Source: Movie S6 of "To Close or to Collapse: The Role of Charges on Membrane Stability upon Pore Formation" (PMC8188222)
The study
The authors make giant unilamellar vesicles (GUVs), cell-free model membranes, from neutral lipid (POPC) mixed with varying amounts of negatively charged lipid (POPG). They challenge them with an electric pulse or a detergent and follow how the membrane responds under the microscope.

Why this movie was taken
It belongs to the detergent experiments, which use no electric field. Concentrated Triton X-100 was added to the chamber (final 1 mM) containing charged POPC:POPG (1:1) GUVs. Imaging is phase contrast at high temporal resolution, in a single panel, with no fluorescent marker. GUVs are grown in sucrose and diluted in glucose; the difference in refractive index gives the contrast and the bright halo at the membrane. A gap in the halo would mark an optically visible pore, and fading contrast would mean the sugars are mixing. The vesicle is about 50-60 µm across; no scale bar. The printed clock runs from 0 to 9800 ms, about 50 ms per frame, counted from the start of observation, not from detergent addition. Playback is slowed down.

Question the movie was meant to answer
How does the membrane of a charged vesicle respond to detergent, and how fast?

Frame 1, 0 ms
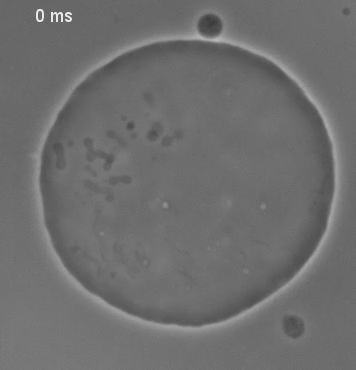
The membrane here is a single closed lipid bilayer, half neutral POPC and half negatively charged POPG, with no proteins or cytoskeleton. Lipid packing and hydrophobic cohesion hold it together. If a pore opens, line tension along its edge pulls it shut while membrane tension pulls it wider. The bilayer keeps sucrose inside and glucose outside, so sugar contrast reports whether it is sealed. Triton X-100 partitions into the bilayer from outside; in other membranes it adds area, crosses between leaflets, raises permeability, lowers pore edge tension and finally breaks lipid into mixed micelles. The experiment asks how a highly charged membrane fails under that assault, and how quickly.

For now the vesicle is sealed at visible scale: the halo is unbroken around the rim and the sucrose interior is still darker than the medium. The membrane is not taut, because its outline is gently wavy, which suggests excess area and low tension. Detergent insertion may already have supplied some of that area, since the clock did not start at addition, but one frame cannot show this. The dark, beaded structures over one side are probably sucrose-filled buds or tubules, storing further membrane, although small attached vesicles are possible. Two small neighbouring vesicles also retain their sucrose.

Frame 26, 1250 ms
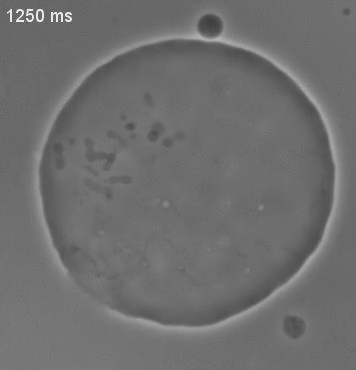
The charged bilayer has now ruptured: after more than a second of apparent integrity, a pore opened in the rim on the side carrying the tubules, between 1150 and 1200 ms. Its two lips are already about 6 µm apart when first visible and about 10 µm apart 50 ms later. The halo and dark inner shading end abruptly at each lip, so sucrose is probably escaping there, while a thin contour still bridges the gap, probably lipid left behind. Elsewhere the interior keeps its contrast, as expected for a pore this young.

The membrane was still gently undulating before it failed, so high tension is an unlikely driver. More probably, inserted Triton X-100 has lowered the cost of a pore edge, since its cone-like shape suits a curved rim. Charge would help: in other work, 50 mol% PG lowers the edge tension of PC membranes from about 40 to 23 pN without detergent (PMC9710609). A nanoscale defect could then grow rather than reseal. The tubules show no clear retraction, and both small neighbours stay closed, so failure began locally rather than by wholesale dissolution. Whether line tension can still close this pore is undecided.

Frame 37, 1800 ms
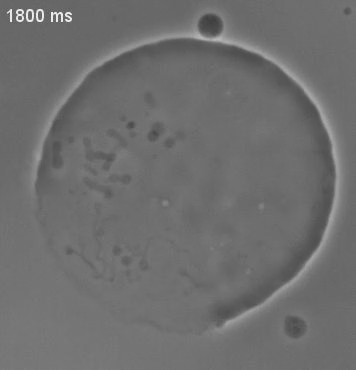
The charged membrane is not resealing but bursting: the opening grows steadily, its two lips travelling in opposite directions along the rim at roughly 38 and 30 µm/s. The halo gap widens from about 10 to nearly 50 µm of rim without pausing. Line tension is therefore failing to close it, which fits an edge made cheap by Triton X-100 and probably by POPG repulsion.

The lips are probably the real edge of the flat bilayer. The halo falls away within about 2 µm at each lip, whereas sucrose diffusing freely for half a second would blur a purely chemical front over tens of micrometres. A faint contour persists along the former rim behind them. In a lipid-labelled vesicle of the same composition given the same detergent, a similar sharp front crosses the membrane and leaves dimmer lipid in place, so this contour is probably bilayer broken into tubules and fragments, no longer a barrier.

Threads and round buds near the gap stand out more clearly, probably because sucrose around them has been diluted while the buds stay sealed. The far rim keeps its full contrast and the outline has not shrunk, so the vesicle is opening from one side.

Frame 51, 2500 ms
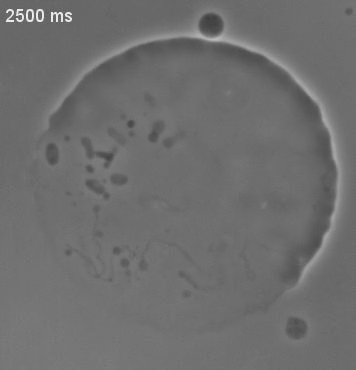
The charged vesicle keeps bursting without resealing, but more slowly: its two lips now advance at roughly 24 and 17 µm/s, and the gap spans nearly half the rim. Both lips are still sharp, so this is probably still a bilayer edge advancing rather than sugar spreading. A faint contour continues past the lips, and an attached bud stays almost in place as a lip passes it. The edge is therefore not dragging a retracting sheet with it; more probably, flat bilayer is breaking into tubules and fragments where it lies and staying behind the edge.

The remaining rim keeps its overall radius but becomes more ruffled near the lower lip, suggesting a slack membrane, perhaps with detergent-added area. Several beaded tubules shorten and thicken into ovals while staying dark, so they remain closed to sugar as they remodel. The first to shorten are those the lip has just reached, whereas rods farther along hold their length. Loss of the sugar around them, or release from the parent bilayer, may therefore trigger the rounding, with Triton X-100 probably altering their curvature as well. More fine threads emerge as surrounding contrast fades, though whether they are new is unclear. Both neighbours keep their sucrose.

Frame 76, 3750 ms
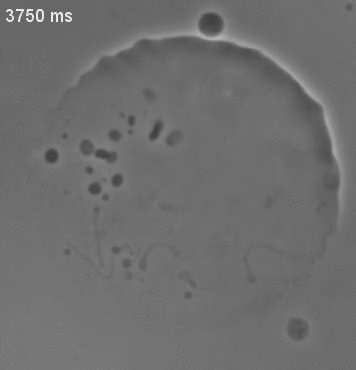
The burst runs its course in this interval. The lips slow to roughly 10-13 µm/s on average, and each stays sharp until about 3000 ms, some 1.8 s after the pore appeared, then blurs into a gradual fade along the rim. About 40% of the rim keeps contrast. The faint contour along the opened side smears out and mostly vanishes, probably because the lipid fragments disperse; in a labelled vesicle of the same kind the lipid left behind also spreads outward over seconds. The attached buds hardly move, so no retracting sheet is dragging them.

The far rim, at full contrast until now, starts to dim from about 3500 ms, so sucrose loss has probably reached across the vesicle and from here contributes to the loss of halo.

The remaining membrane buckles into scallops and a few corners, the mark of a slack bilayer with excess area, probably still gaining Triton X-100. Most short tubules have rounded into dark spheres, and the branched one into two beads. A sphere needs less area per volume, so they have probably passed membrane back or lost some to detergent. Long threads persist, one with a bulb at its tip joining the fading rim, showing that dissolution is incomplete. Both neighbours remain intact, although the lower one may be paler.

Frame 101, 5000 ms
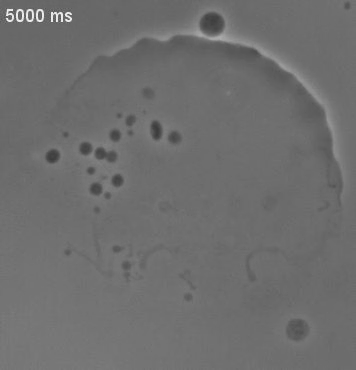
The charged vesicle is still losing its barrier, but what continues is mainly the fading that follows the burst. Its halo ends recede at only about 4 µm/s each with no sharp lip, while the halo along the surviving arc drops to about two-thirds of its starting strength. Contrast falling everywhere at once favours a sucrose gradient running down over further tearing, though slow lipid loss may contribute. The arc does not shrink, so nothing is drawing the vesicle closed.

The remaining bilayer stays slack: its scallops deepen on one side, and on the other one corner softens while a kink forms nearby. A dark pouch inside the rim pales to a thin hairpin outline, so its lumen has probably equalised with the surrounding sugar while its membrane survives. That shows fading contrast need not mean lost lipid.

Most remaining rods round up while staying dark, still sealed; one is only oval. The long threads grow fainter, and the one with a tip bulb becomes thicker as its bulb blurs into the shaft, probably detergent-driven remodelling. Both neighbours remain closed.

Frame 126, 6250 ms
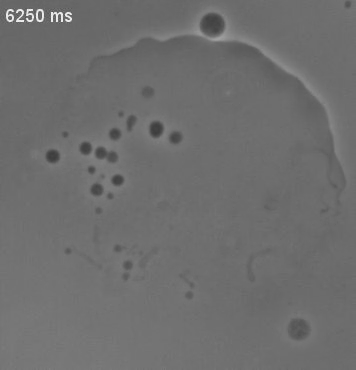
The charged vesicle stays open while its sugar contrast runs down: the halo along the surviving arc falls to about half its starting strength. Its visible ends now creep by only a few micrometres per second and fade so gradually that where they lie is a matter of judgement, so no advancing tear can be recognised. Thin dark contours stay visible where the halo has gone. The loss is therefore probably mostly sucrose, though slow lipid loss may add to it. The arc does not shrink, so no contractile closure is under way.

The bilayer stays slack and mobile: some scallops flatten, corners soften and a new kink forms, while one lip bends into a step and the other into a pointed bulge. A fine strand running inward beside the hairpin fold stands out more, so membrane persists where sugars have nearly matched.

The last large oval bud rounds into a sphere, and a nearby small bead joins its larger partner as one elongated body, perhaps drawn in through a shared neck. The long threads shorten visibly from their faintest ends, through solubilization or loss of luminal sucrose. The dark buds and both neighbours remain sealed.

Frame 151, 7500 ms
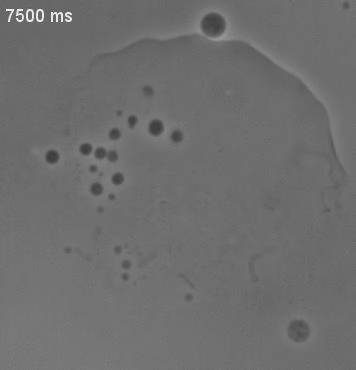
The charged vesicle keeps losing contrast slowly, its visible rim shortening by at most a few micrometres per second while halo and inner shading weaken along the surviving arc, now at about 40% of the starting halo. Thin contours persist where one lip's pointed bulge has lost contrast, so some bilayer remains there after the sugars have nearly equalised. The arc does not shrink and its scallops flatten further; relaxation of the slack membrane or loss of lipid to micelles could explain this.

The sealed buds are no longer all holding: a bead about 1 µm across stays dark until 7100 ms, then loses most of its contrast within 100 ms. It leaves a pale ghost in the same place that does not fade further, so the bead more probably became permeable and lost its sucrose than dissolved. Larger buds nearby stay dark, so each compartment seems to fail separately.

The elongated body contracts into a near-sphere with a small nub, continuing the earlier merging. One kinked thread straightens into a short rod, while others shorten or fade, as expected if Triton X-100 is still remodelling them. Both neighbours stay closed.

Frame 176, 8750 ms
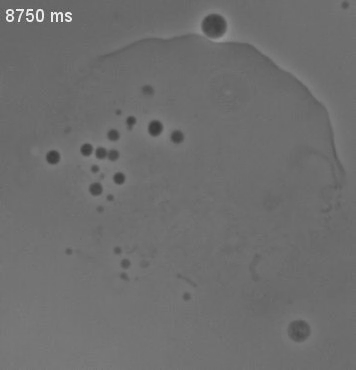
The charged vesicle is still failing, but its breach has nearly stalled: the visible rim shortens by only about 1-2 µm/s at the tubule-side lip and hardly at all at the other. That fits a nearly spent sucrose gradient, although slow lipid loss remains possible. The surviving arc neither closes nor shrinks, and its bends still shift, so the bilayer remains fluid and slack.

The thin membrane is changing most. The strands beside the second lip break into a grainy chain, probably by beading or solubilization. A faint short tubule contracts into a pale bead, while the curved thread loses its side arm and becomes a stubby crescent; Triton X-100 is probably still altering curvature and removing lipid.

The nub on the merged bud grows more distinct and paler instead of being absorbed, so I overstated that merging: a narrow neck probably still separates the two. The larger buds and both neighbours stay dark, still sealed to sugar well after the parent membrane failed.

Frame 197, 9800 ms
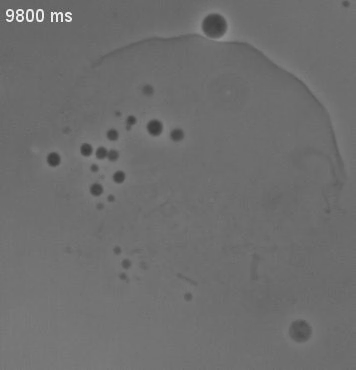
The charged vesicle ends the movie open and unrepaired, about 8.6 s after the breach appeared, although the breach has stopped spreading. The tubule-side lip even becomes visible about 2 µm farther along the rim, while the other lip holds. This is probably faint bilayer swinging back into view rather than closure, so at this late stage the end of the visible rim need not be the membrane's edge. The surviving arc smooths its bends without shrinking, so the bilayer is still fluid.

The strands beside the second lip draw into a more continuous thread with a bead at its tip, so I was too quick to read their graininess as breakup. The stubby crescent straightens into a rod.

An isolated bead about 1 µm across stays dark until 9650 ms, then loses most of its contrast by 9800 ms, a second abrupt leak or dissolution. The merged bud's nub remains distinct, consistent with a neck. Most buds and both neighbours stay sealed, so 1 mM Triton X-100 has not yet solubilized everything: the parent bilayer burst quickly from one point, while its sealed remnants fail one by one and slowly.

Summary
The vesicle is a protein-free POPC:POPG bilayer separating sucrose from glucose. It stays intact only while lipid cohesion and pore-edge tension outweigh Triton X-100 inserting into the membrane. It looked slack but sealed until 1150 ms; by 1200 ms a pore about 6 µm wide had opened on the tubule-bearing side. It never resealed. Two sharp lips ran along the rim at roughly 30-40 µm/s until 1800 ms and about 20 µm/s until 2500 ms, then blurred after about 3000 ms. This was a burst of about 2 s, probably flat bilayer breaking into tubules and fragments, whose faint contour dispersed. From about 3500 ms the far rim also faded, to half its halo by 6250 ms and a third by 9800 ms, as sucrose ran down.

The surviving arc buckled and later smoothed without closing, so it remained fluid, with little sign of edge tension pulling it shut. Between about 1800 and 6250 ms, most short tubules rounded into spheres that kept their sucrose. Two small beads then lost contrast within 100-150 ms, at 7100-7200 and 9650-9800 ms. Most larger buds and both neighbouring vesicles stayed sealed.

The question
This charged vesicle responded by bursting from one side, followed by slow, incomplete disassembly of what was left. The frames at 1150-1200 ms show that the opening became visible within 50 ms; those from 1200 to about 3000 ms show sharp lips advancing without resealing; those at 7500 and 9800 ms show surviving membrane.

The answer is partial. Failure and lack of repair are clear, and the early lips are too sharp to be a diffusing sugar front, so their speed probably reports the bilayer edge. After about 3 s, phase contrast mixes membrane loss with sugar mixing. Time from detergent addition is unknown. Without a neutral POPC vesicle, this movie cannot show that charge caused the instability. Elsewhere, 50 mol% PG lowers pore edge tension from about 40 to 23 pN (PMC9710609), which makes a role for charge plausible.

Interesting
1. Sealed buds and both neighbours outlasted the parent by more than eight seconds. Each compartment may fail through its own rare defect, or receive different detergent doses. The first bead to fail left a lasting pale ghost, which favours leakage over dissolution. The survival is clear, its cause is not. Timing leakage in many vesicles of known size, with uniform detergent delivery, would separate these.

2. Short tubules rounded while keeping sucrose, and those the lip reached first shortened first. Loss of the surrounding sugar, or release from the parent bilayer, may trigger rounding, with Triton changing curvature. Rounding and its order are seen; the mechanism is speculative. Opening tubulated vesicles without detergent, with labelled lipid to track area, and repeating with matched sugars and detergent would test it.

3. A faint contour stayed behind the lips and then smeared out. In a lipid-labelled vesicle of the same kind, a sharp front also leaves dimmer lipid in place that later disperses, so this is probably fragmented bilayer. I am fairly confident that lipid remains, less so about its form. Imaging a fluorescent lipid and an encapsulated dye together would show whether the barrier fails exactly at the advancing edge.

